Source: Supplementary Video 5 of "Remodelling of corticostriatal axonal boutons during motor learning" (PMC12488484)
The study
The authors use two-photon imaging through a chronic window over the dorsolateral striatum of awake, head-fixed mice to follow axons and their boutons while the mice learn a cued lever-pushing task. A push past a threshold after a tone earns water; pushes between trials, or too small, are unrewarded.

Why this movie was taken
It shows the input from the parafascicular nucleus of the thalamus, for comparison with motor cortex axons in the same region. Wild-type mouse, late stage of learning (day 8 or later). Thalamic neurons were sparsely labelled with AAV carrying the calcium sensor GCaMP6s (grey, brighter when calcium rises), so the signal comes from their axons and boutons in the striatum. Top: imaging field, with clock. Below, drawn as time passes: cue onset (blue bars), lever position in mm (grey trace), reward delivery (red bars). Acquired at about 15 Hz; movie frames are about 0.27 s apart, for about 133 s. Scale bar 20 µm.

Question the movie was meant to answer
When, if at all, does calcium change in these axons and boutons relative to cues, rewarded and unrewarded lever pushes and rewards, and how does it compare between boutons?

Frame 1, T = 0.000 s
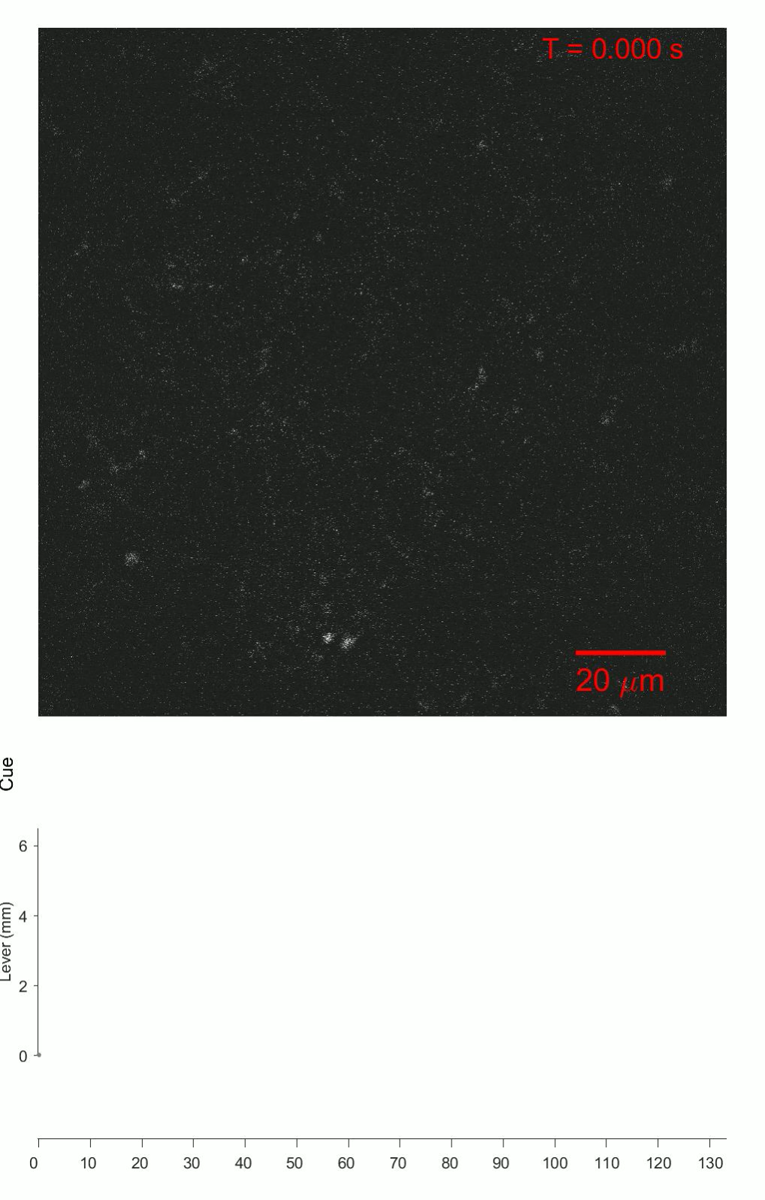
Parafascicular thalamic neurons send glutamatergic axons into the dorsolateral striatum, where, from other work, their boutons contact spiny projection neurons and cholinergic interneurons, and can signal salient events and help shape ongoing action. An action potential arriving at a bouton opens voltage-gated calcium channels; the calcium triggers transmitter release and also binds GCaMP6s. Brightness therefore reports presynaptic spiking, but the sensor rises over a hundred milliseconds or more and fades over roughly a second, so closely spaced spikes blur together. Boutons of one axon should tend to brighten together, because they share its spikes, whereas boutons of different axons can differ. The trained mouse will now hear cues, push the lever and sometimes earn water, which tests whether this input follows the cue, the movement, the reward or none of them.

At this moment the mouse is holding the lever at its resting position, and no cue or reward has been marked. Most of the labelled arbor is close to baseline: only scattered, faint, micrometre-sized spots, probably boutons, stand above the noise, and the thin axon between them is barely resolved. Two neighbouring boutons and one more some 45 µm away are brighter. They may be spontaneously active, or simply hold more sensor or resting calcium; one frame cannot separate these.

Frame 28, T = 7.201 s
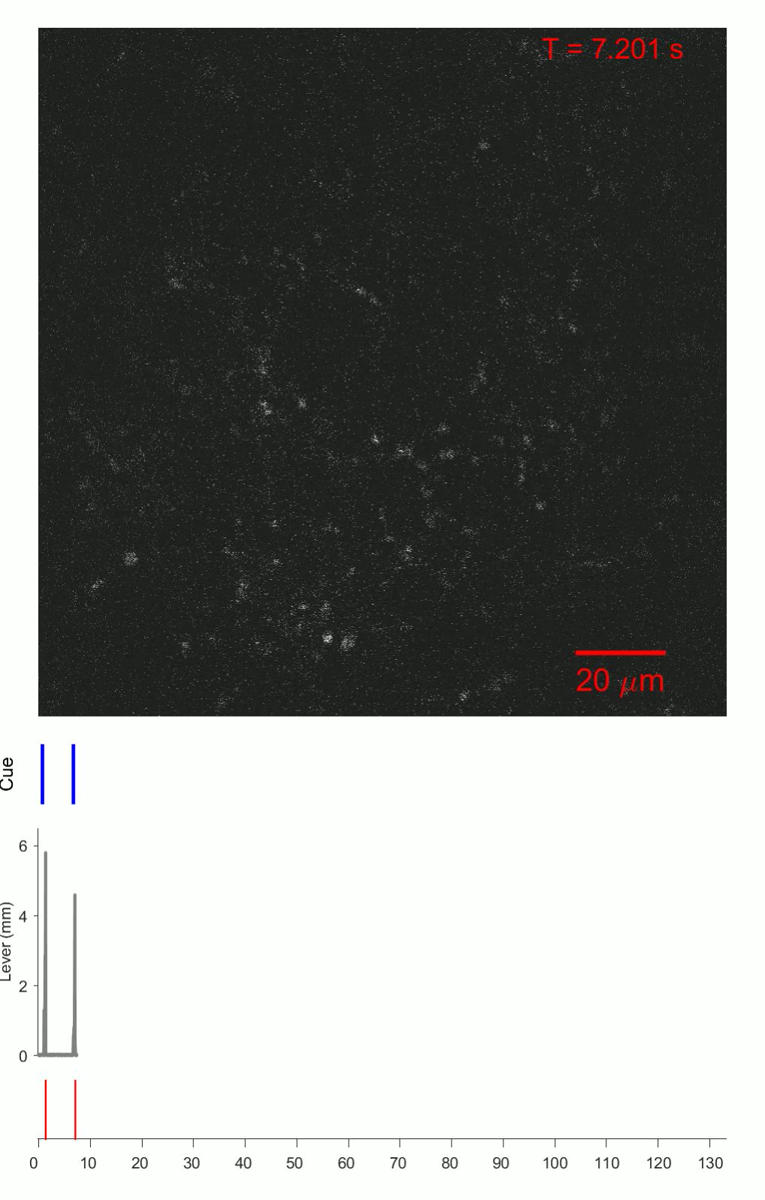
Parafascicular axons fired strongly around the first rewarded push. The arbor was still at baseline just after the cue, with the push under way. Boutons across the field began to rise together by 1.6 to 1.9 s, a few tenths of a second after push and reward, and by 2.4 s strings of boutons and the thin axon between them were bright. This near-synchrony probably means that spikes invaded many branches of one or a few co-active axons. Cue, push and reward fall within about a second, so sensor lag leaves the trigger undecided.

Calcium kept climbing until about 3 s, so firing probably continued for a second or more after reward. It then fell with a time constant of about 2 s, leaving many boutons visible at 5.9 s; sensor decay and calcium clearance after a strong train could explain most of this tail. The two neighbouring boutons that were bright at the start did not brighten, favouring high resting signal over spontaneous activity.

A second cued push has just been rewarded, but the boutons are still dim, so any second response has yet to become visible.

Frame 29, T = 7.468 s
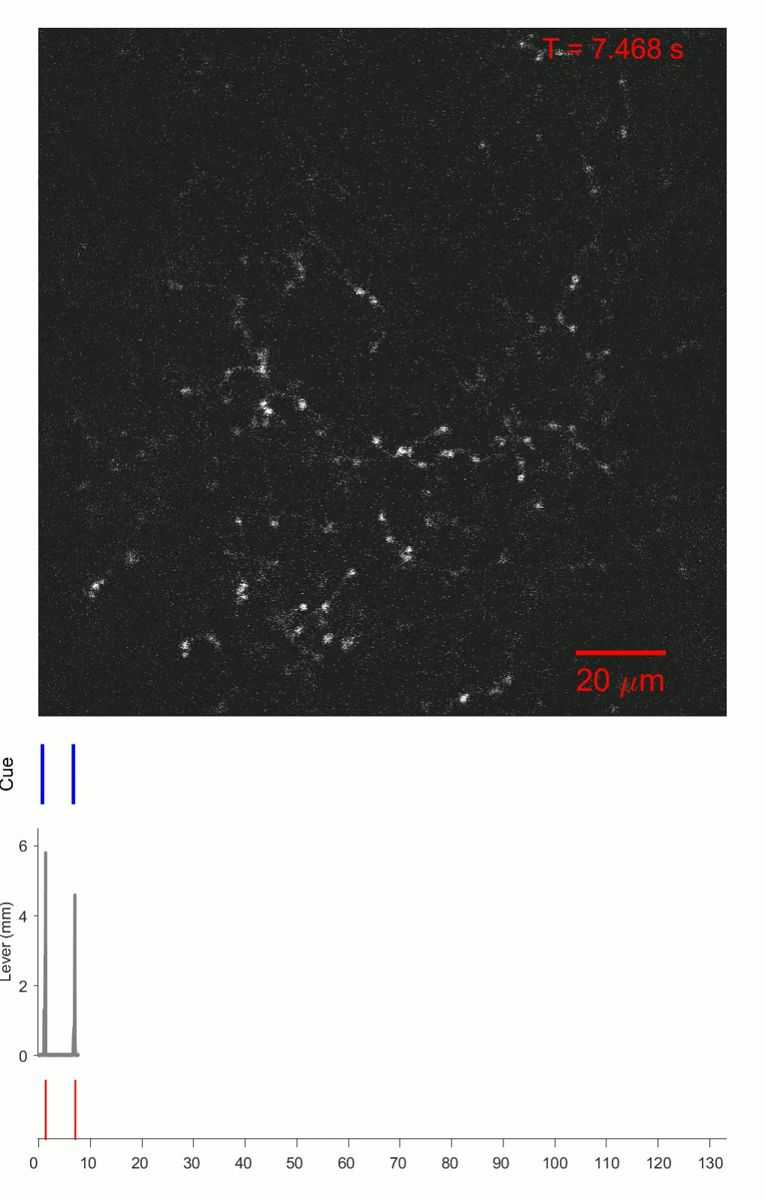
The parafascicular axons have fired again: within one frame interval, calcium has jumped in boutons across the arbor and in parts of the thin axon linking them. A spike crosses this field in about a millisecond or less, so invasion of many branches by a brief burst would look simultaneous, as it does here. The response now accompanies both rewarded pushes.

The rise comes nearly 1 s after the cue but within about half a second of the push and reward, with the lever already back at rest. A strong, short-latency cue response should have been visible by 7.2 s, so most of the spiking probably began around the push or reward, which remain inseparable.

Boutons differ in gain: several that were barely detectable now stand out, while the steadily bright neighbouring pair hardly changes. That pair may belong to an axon that did not fire, or hold high resting calcium that masks a small rise; differences elsewhere could also reflect calcium entry, sensor content or focal depth.

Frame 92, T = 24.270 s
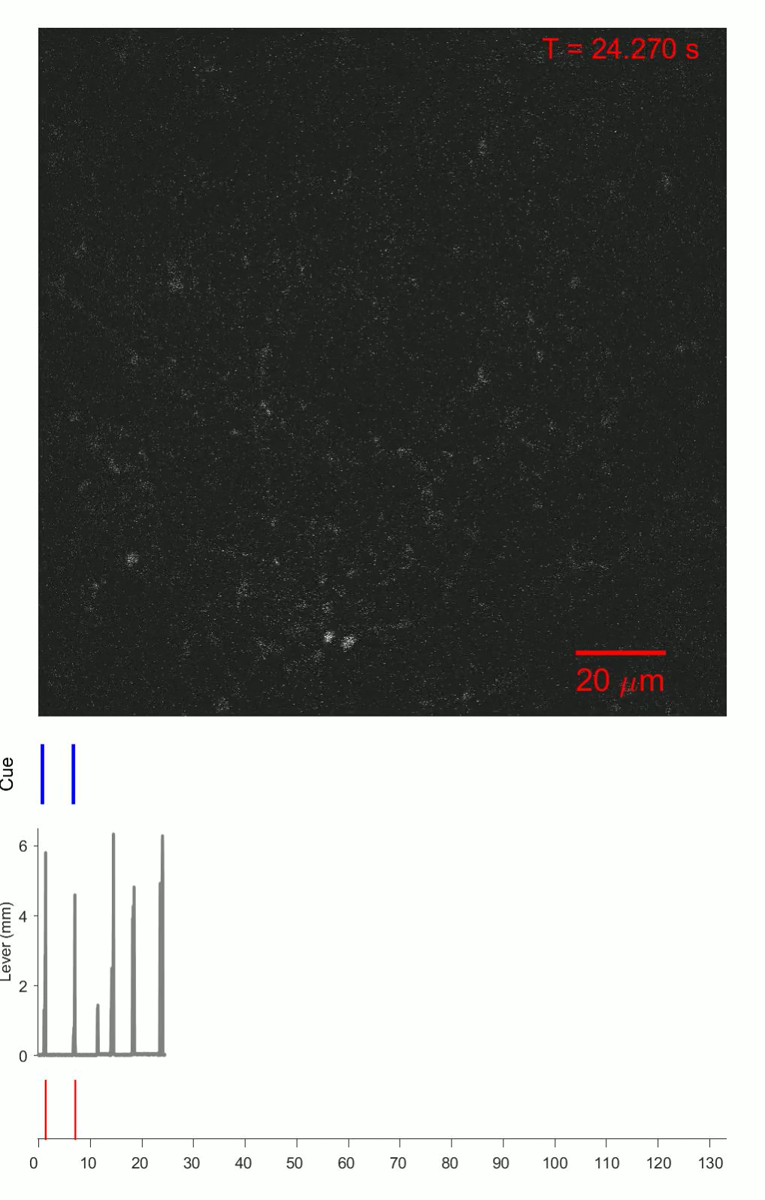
The parafascicular axons fire in repeated volleys after the second reward, then respond only weakly while the mouse keeps pushing. Calcium peaks at 7.7 s, sags, and climbs again to another maximum at 9.9 s, about 3 s after reward. Firing was therefore renewed, rather than simply slow to clear, perhaps during drinking, although licking is not recorded. By 13.1 s most calcium has cleared.

Four uncued, unrewarded pushes follow, one small and three as large as the rewarded ones. About half a second after the push near 14.4 s, boutons across the arbor rise together, but only by about a fifth of the rewarded response, and soon fade. The push near 18.4 s brings a barely detectable rise. The latest push is too recent to judge. A full-sized push alone can thus be followed by a few shared spikes, but not by the strong response; that may need reward, or a push made after a cue.

The persistently bright pair never joins the rises. One member dims by about a sixth after this reward while the other holds steady; a slight focal shift, perhaps from licking, could cause this.

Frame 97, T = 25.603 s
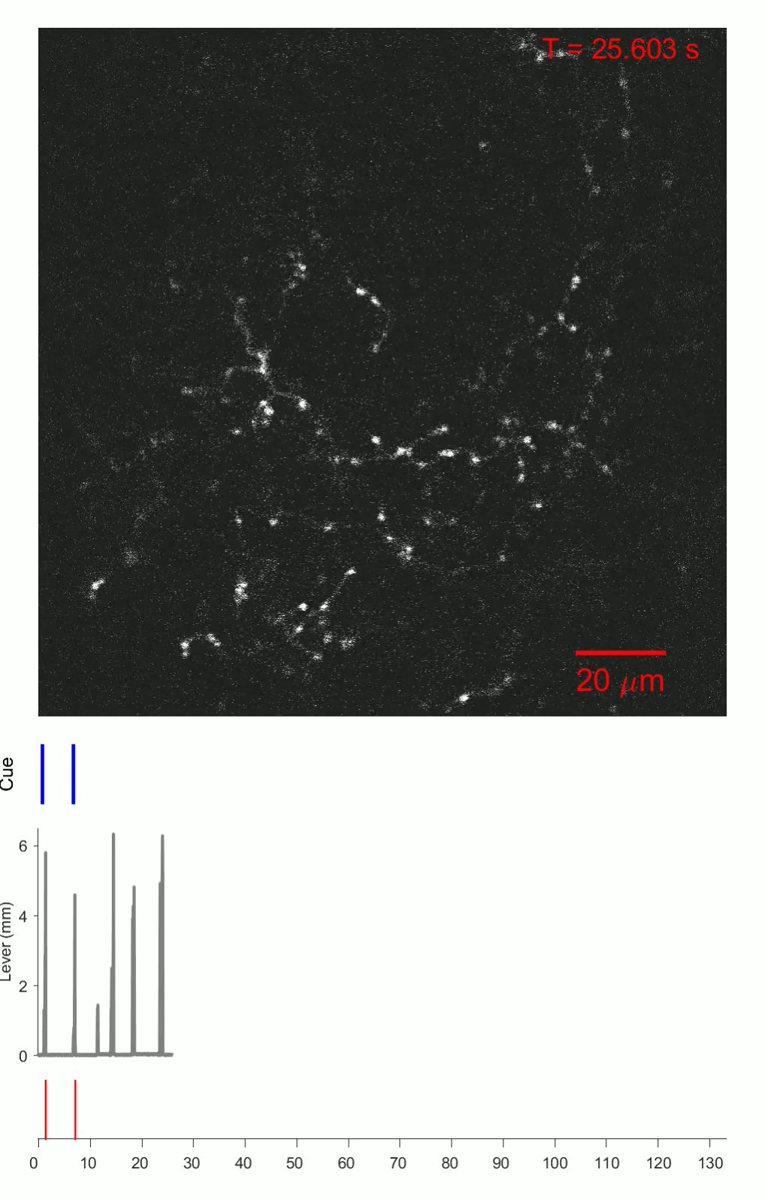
The parafascicular axons now fire strongly with no cue or reward, so neither is required for an arbor-wide response. This narrows the earlier reading that reward or a cued push might be needed. A very faint shared rise accompanies the latest uncued pushes at 23.7 to 24.5 s, less than a tenth of a rewarded response. The main climb comes later: calcium is plain across the arbor at 25.07 s and keeps rising through 25.6 s, to about the height of the rewarded responses, when linking axon and branch points also stand out.

Boutons throughout the field begin together, and the stepwise climb over half a second suggests repeated spikes summing rather than one brief burst. The lag of about a second after the push exceeds the sensor's delay, so the drive is probably something following the push, such as licking for expected water, another movement or arousal, none of which is recorded. Coincidental spontaneous firing is also possible.

The persistently bright pair does not brighten, and many boutons now outshine it, so it probably belongs to an axon not recruited here.

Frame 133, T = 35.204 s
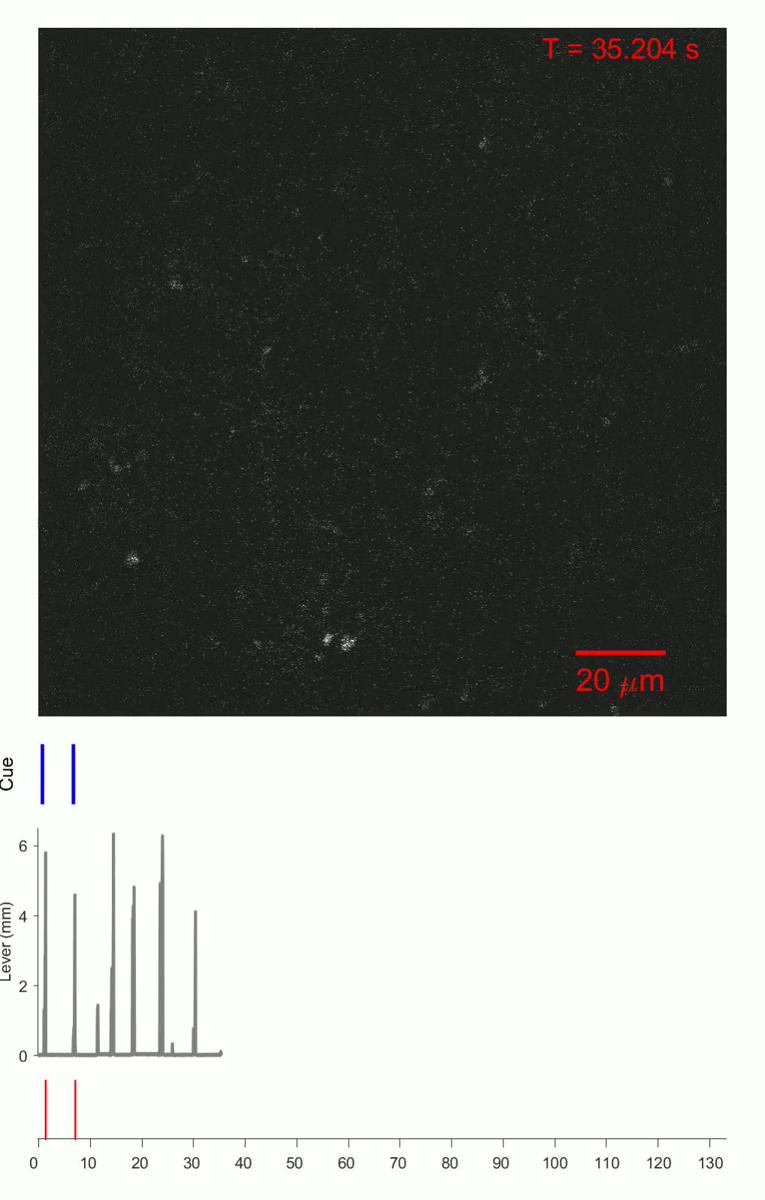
The parafascicular axons stop firing strongly soon after the uncued event, and their boutons return to baseline. Calcium has clearly fallen by 27.2 s, though linking axon is still traceable; only faint boutons remain at 28.8 s, and the arbor is nearly dark by 30.1 s. The time constant, about 1.4 s, is close to what GCaMP6s decay and calcium extrusion would give once a short spike train ends. After the second reward, by contrast, firing was renewed for about 3 s, so reward or drinking may prolong activity, although one uncued event is a weak comparison.

A lever twitch near 26 s came after calcium had begun rising, so it cannot be the trigger; both may reflect ongoing movement or arousal. The uncued 4 mm push near 30.4 s, almost as large as the second rewarded one, is followed within half a second by a faint shared rise, about a tenth of a rewarded response, which is gone by about 32 s. Pushing can therefore accompany a few spikes, but again not strong firing. The persistent pair remains bright while its neighbours go dark, consistent with high resting signal.

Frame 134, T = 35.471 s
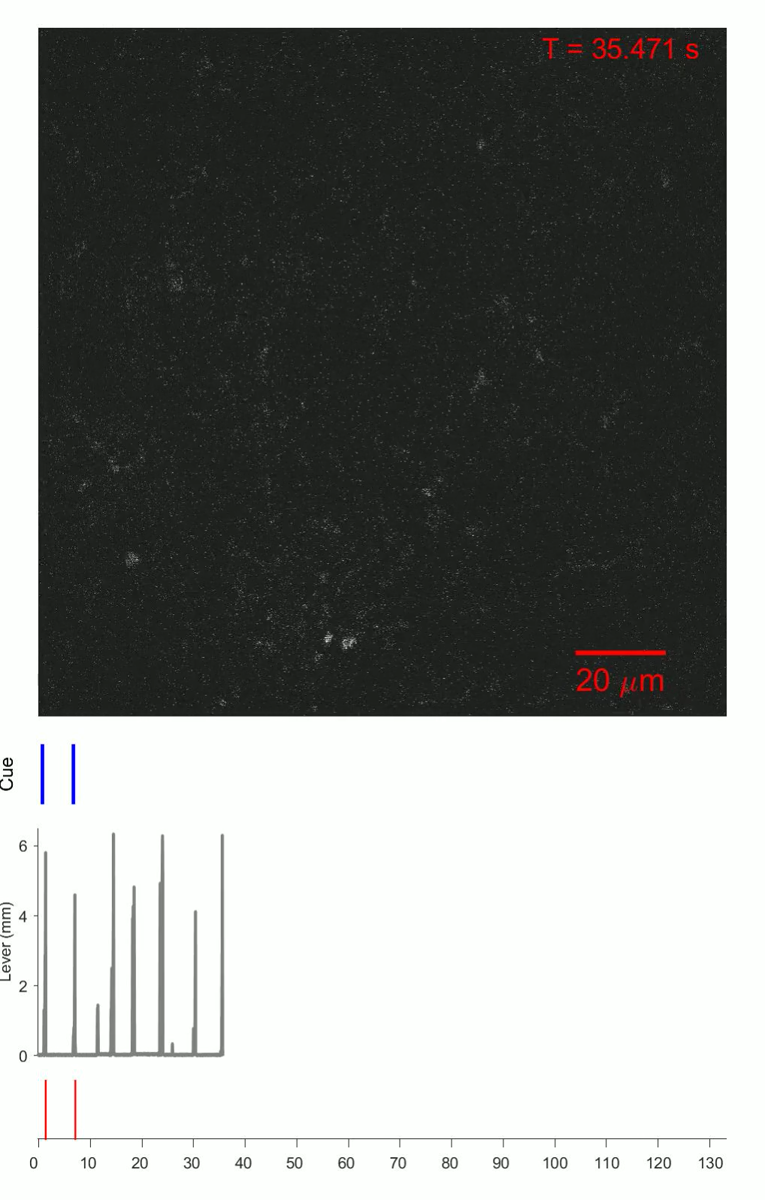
The parafascicular axons remain quiet as the mouse makes a large push of about 6.3 mm with no cue or reward. The lever had barely begun to move at 35.20 s and reached its peak within this interval, yet boutons across the arbor stay near baseline and the axon between them does not stand out. The slight differences among faint boutons are no larger than noise.

Strong firing that led the push, or began with its first movement, should probably have raised GCaMP6s fluorescence by now. These axons therefore do not appear to send a strong preparatory or push-initiating burst here, although a few spikes could be missed. Spikes from the last 100 to 200 ms may still be hidden by sensor lag, and the earlier uncued event appeared nearly a second after its push, so a later response remains possible. If none follows, this would be the clearest sign yet that even a full-sized push does not recruit this input by itself.

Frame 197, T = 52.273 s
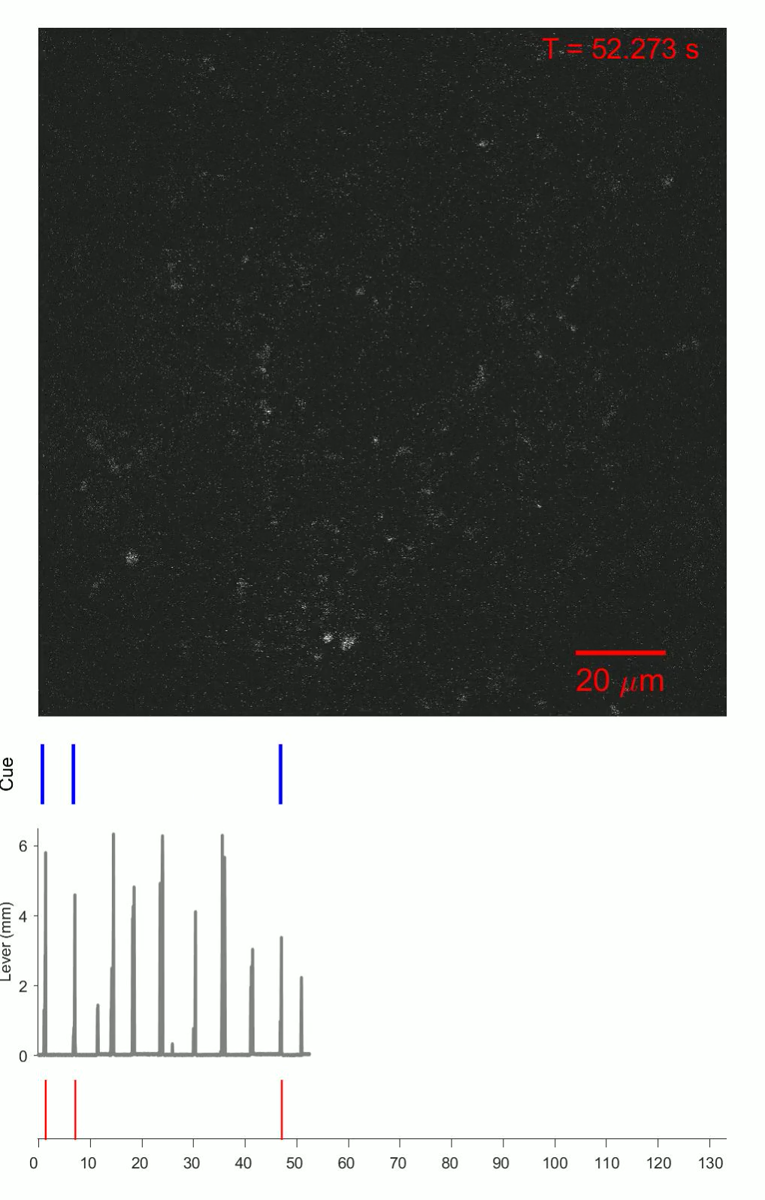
The parafascicular axons answer the third rewarded push, after nearly ignoring the uncued pushes before it. The 6.3 mm push was followed by another of about 5.7 mm, yet calcium rises only about 4% as much as after a reward, near 37 s, and boutons are near baseline by 38.4 s. The pushes near 41 s evoke nothing detectable.

Boutons are still dim at 46.7 s, just after the cue and with the lever already moving. A modest 3.4 mm push is rewarded at about 46.9 s; boutons begin to rise by 47.2 s and climb to a single peak at 48.3 s, with linking axon bright across the field. Push size therefore does not set recruitment. The rise starts within about 0.3 s of push and reward and continues for another second, so some firing follows reward, but this response is not renewed: it simply decays, much like the uncued event.

By 52.3 s only faint boutons remain, and another uncued push near 51 s leaves no visible step in the decay. The persistent pair does not join; one member again dims after reward, so a small focal shift during drinking is likely.

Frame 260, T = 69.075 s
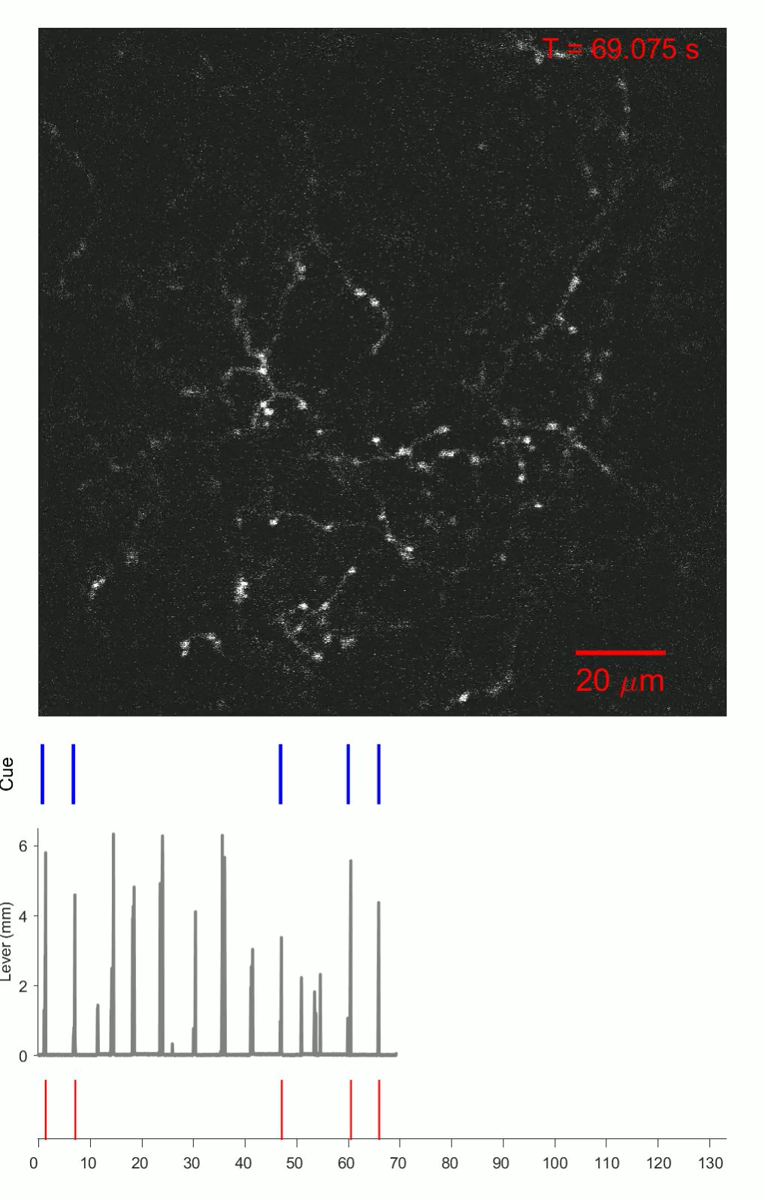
Parafascicular axons respond to the fourth and fifth rewarded pushes, so all five so far have recruited them. Around the small uncued pushes near 53 and 54 s, boutons rise together only faintly, by about a seventh of a rewarded response, peaking near 54.4 s and gone by about 56 s. After the cue near 60 s, boutons across the arbor are raised at 60.8 s, roughly half a second after push and reward. Calcium then climbs in waves, peaking at 61.3, 62.4 and most strongly 63.7 s, so spiking was renewed for more than 3 s after reward, perhaps during drinking.

At 66.1 s, just after the fifth reward, calcium is already turning upward from its residual level. It peaks at 66.4 s and more strongly at 67.5 to 68 s, and is in a shallow trough at 69.1 s, with the same boutons and branches still bright. This repeatable pattern suggests the same axons are recruited, with stable differences in bouton gain or sensor content. Volleys spaced about 1 to 1.5 s apart would fit bouts of licking, which is a guess. The persistent pair does not join the rise, and one member dims after each reward.

